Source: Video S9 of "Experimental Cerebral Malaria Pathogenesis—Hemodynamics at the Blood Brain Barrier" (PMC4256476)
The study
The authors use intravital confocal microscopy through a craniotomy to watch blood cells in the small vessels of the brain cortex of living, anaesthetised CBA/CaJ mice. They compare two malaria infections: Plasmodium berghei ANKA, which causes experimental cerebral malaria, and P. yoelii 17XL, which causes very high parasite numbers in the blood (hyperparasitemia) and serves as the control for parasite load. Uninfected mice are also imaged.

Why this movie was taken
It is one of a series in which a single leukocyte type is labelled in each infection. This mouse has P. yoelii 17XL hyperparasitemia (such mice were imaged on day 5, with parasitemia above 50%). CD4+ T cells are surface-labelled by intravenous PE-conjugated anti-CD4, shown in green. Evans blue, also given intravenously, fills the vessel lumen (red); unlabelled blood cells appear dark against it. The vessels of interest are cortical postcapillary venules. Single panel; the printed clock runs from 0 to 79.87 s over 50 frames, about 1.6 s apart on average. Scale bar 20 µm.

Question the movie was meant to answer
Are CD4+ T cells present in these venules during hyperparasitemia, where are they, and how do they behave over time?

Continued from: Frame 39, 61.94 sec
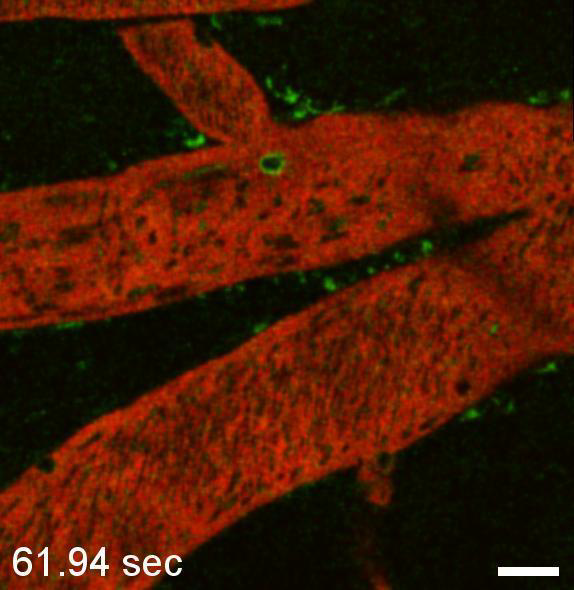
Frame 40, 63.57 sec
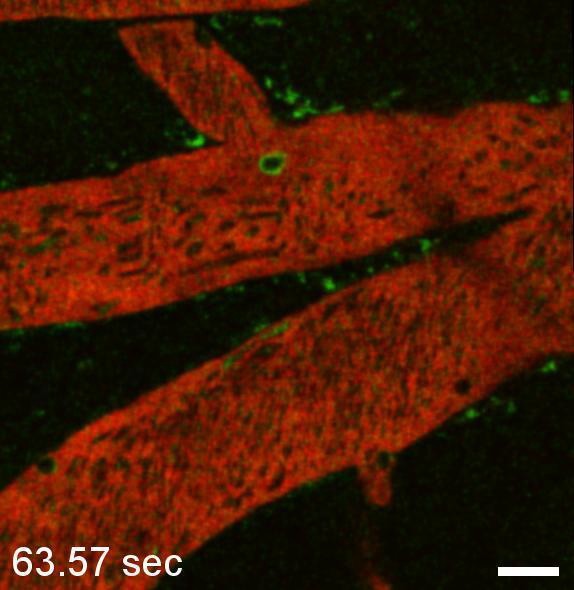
The CD4+ T cell at the branch mouth remains adherent, now for nearly 64 s. Its ring moves by no more than about 0.2 µm in this step and does not lengthen, so adhesion continues, with any crawling too slow to show between neighbouring frames.

The other attached cells also hold: both rounded cells in the lower venule are in place, and the body in the side-branch mouth and the dark indentation in the narrow branch keep the positions they have had since the start. For the indentation, attached leukocyte and bulging wall cell both remain possible.

The streak near the upper venule's branch-side wall has gone, confirming passage. Anti-CD4 signal now lies in two patches about 20 µm apart along the lower venule's inner wall; these may be two passing cells or one smeared by motion, and adhesion cannot be judged yet.

In the upper venule, erythrocytes mostly occupy the middle and inner-wall side, leaving a smoother, Evans blue-rich layer around the adherent cell. This again fits plasma-rich inflow from the branch, though lower shear there remains a guess. The angular dark outlines are probably motion distortion, not altered erythrocytes.

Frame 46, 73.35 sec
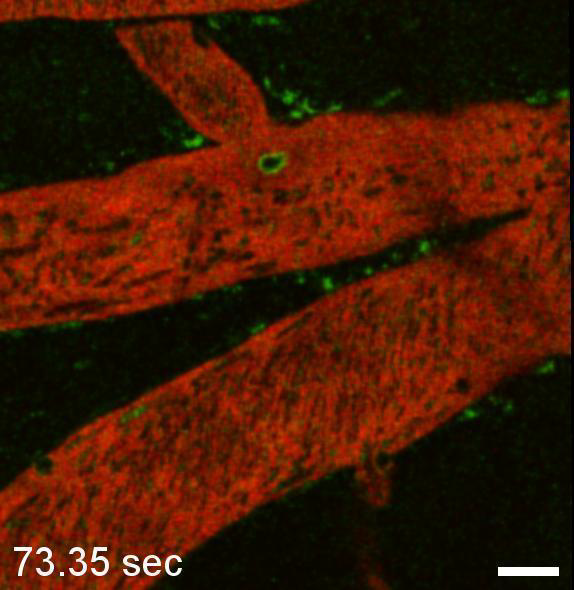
The CD4+ T cell at the branch mouth is becoming more polarised while it stays attached, now for about 73 s. From about 70 s its anti-CD4 ring lengthens and narrows along the venule axis, and a blunt extension, drawn out to a small knob at 71.72 s, forms on the side toward the confluence. That is also the direction in which the cell has moved, about 3.5 µm since the start while the tissue drifted slightly the other way. A leading protrusion on a slowly crawling T cell is therefore plausible; drag from flow could also stretch a tethered cell, as flow direction is not resolved.

The two anti-CD4 signals inside the lower venule's inner wall had gone by 65.20 s, so they passed without adhering; the nearby patch that remains lies outside the lumen. A brighter streak in the upper venule near the confluence at 71.72 s was gone by 73.35 s, and a weak streak in the lower venule is probably another passing cell.

Both rounded cells in the lower venule remain attached, the one near the confluence now about 5 µm from its starting place. The side-branch body and the narrow branch's indentation stay fixed, the latter still either an attached leukocyte or a bulging wall cell. Continually replaced erythrocyte patterns show sustained perfusion.

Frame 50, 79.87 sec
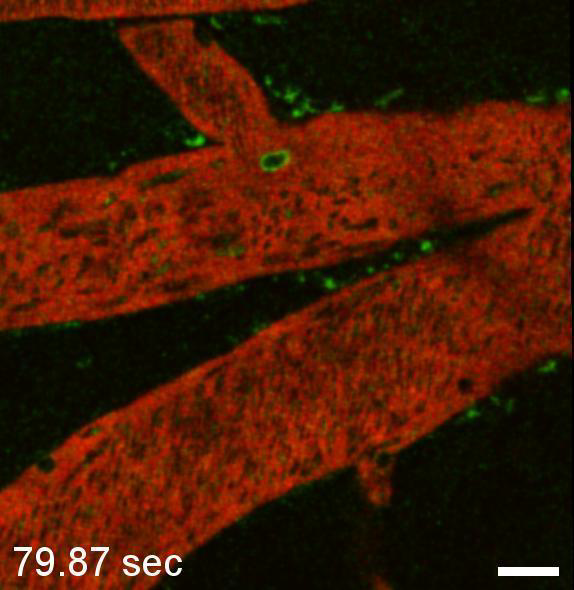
The CD4+ T cell ends the recording still attached beside the branch mouth after nearly 80 s, and more elongated than at any earlier time. Its ring is now about a third longer than wide, with its long axis along the venule and its narrower, extended end toward the confluence. It gained roughly another 0.5 µm relative to the tissue in this interval, for about 4 µm in all. Lengthening along the line of travel favours slow, polarised crawling, though stretching by flow cannot be excluded, and there is no sign of exit.

Both rounded cells in the lower venule remain attached; the one near the confluence has moved about 5.5 µm in all, while the other and the side-branch body have not moved. A small bright anti-CD4 signal passed beside the adherent cell at 74.98 s and was gone by 76.61 s; weaker signals in the upper venule also look like traffic. Fine dark streaks now run through the branch mouth up to the adherent cell, so my plasma-rich, low-shear explanation for its retention is weakened.

In this field, anti-CD4-positive cells circulate but only one CD4+ T cell is clearly retained on the wall, while erythrocytes keep flowing and Evans blue shows no gross leak. Hyperparasitemia therefore coexists here with sparse, lasting but slowly mobile CD4+ adhesion.

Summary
Cortical venules carry blood from capillaries toward larger veins, and their barrier-forming endothelium can also capture leukocytes from flow. From 0 to 79.87 s both venules stayed perfused: erythrocyte patterns were replaced at each frame, and Evans blue showed no gross leak. One CD4+ T cell stayed attached near the branch mouth throughout, while other anti-CD4-positive signals, probably circulating cells, passed within a frame or so (for example at 40.75, 57.05 and 74.98 s).

The T cell was not fully arrested. It advanced about 4 µm relative to the tissue, along the venule axis toward the confluence, at a steady 3 µm/min. Its ring, nearly round at first, became angular by 44 s and from about 70 s lengthened along its line of travel, with an extension at the leading side. The rounded cell near the confluence moved about 5.5 µm the same way, at roughly 9 µm/min in the first 18 s and about 3 µm/min afterwards. The rounded cell farther along the lower venule, the side-branch body and another dark round cell in the upper venule's lumen, well away from the confluence, held their places throughout.

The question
The movie answers the question partly. CD4+ T cells are present but sparse: one bright ring lies inside the venule in every frame. Its persistence while erythrocytes stream past indicates adhesion, and its slow net migration is far below the roughly 5-30 µm/s averages reported for monocytes rolling in brain venules (PMC4102563). There is no visible exit into tissue. Passing anti-CD4-positive streaks show little capture, though weaker ones may not be T cells. In the companion CD4 movie from cerebral malaria, two bright CD4+ cells shift only about 0.5-1 µm in 64 s, among dozens of dark rounded leukocytes and leaked Evans blue. This field is far emptier and shows no gross leak. A single optical plane does not show the endothelial contact, and single fields cannot show whether hyperparasitemia caused this adhesion.

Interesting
1. The T cell and the rounded cell near the confluence both move toward the confluence, while at least three others stay put. The T cell's elongation along its path favours crawling over shear-driven creep, but does not prove it. Crawling CD4+ T cells in kidney glomeruli move at about 9 µm/min (PMC5821889), and one CD8+ T cell in the companion hyperparasitemia movie shifts about 3 µm in 80 s, so this speed is slow but not unusual. I am confident of the displacement but not of its mechanism. Longer z-stacks, flow-direction measurement, and LFA-1 or VLA-4 blockade would help.

2. Retained dark cells with little or no anti-CD4 signal outnumber the bright CD4+ cell. They may be monocytes, neutrophils, CD8+ T cells or trapped parasitised erythrocytes; the one set into the lower venule's edge and the indentation in the narrow branch could instead be wall or perivascular cells. Confidence in their persistence is high, in identity low. Co-labelling with CD45, lineage and endothelial markers, plus fluorescent parasites, would separate these.

3. Anti-CD4-channel patches persist outside the lumen although Evans blue is retained. They could be perivascular macrophages that took up antibody, or autofluorescence. No such patches show in the companion PE anti-CD4 cerebral malaria movie or the PE anti-CD14 hyperparasitemia movie, although display levels may differ, so confidence is low. Weak signal in passing dark cells may also come from parasites: this group has used an RFP-expressing P. yoelii 17XL (PMC3486917), whose emission could overlap PE. Whether this mouse carried it is not stated. PE-isotype and no-antibody controls, with CD206 staining, would test both.

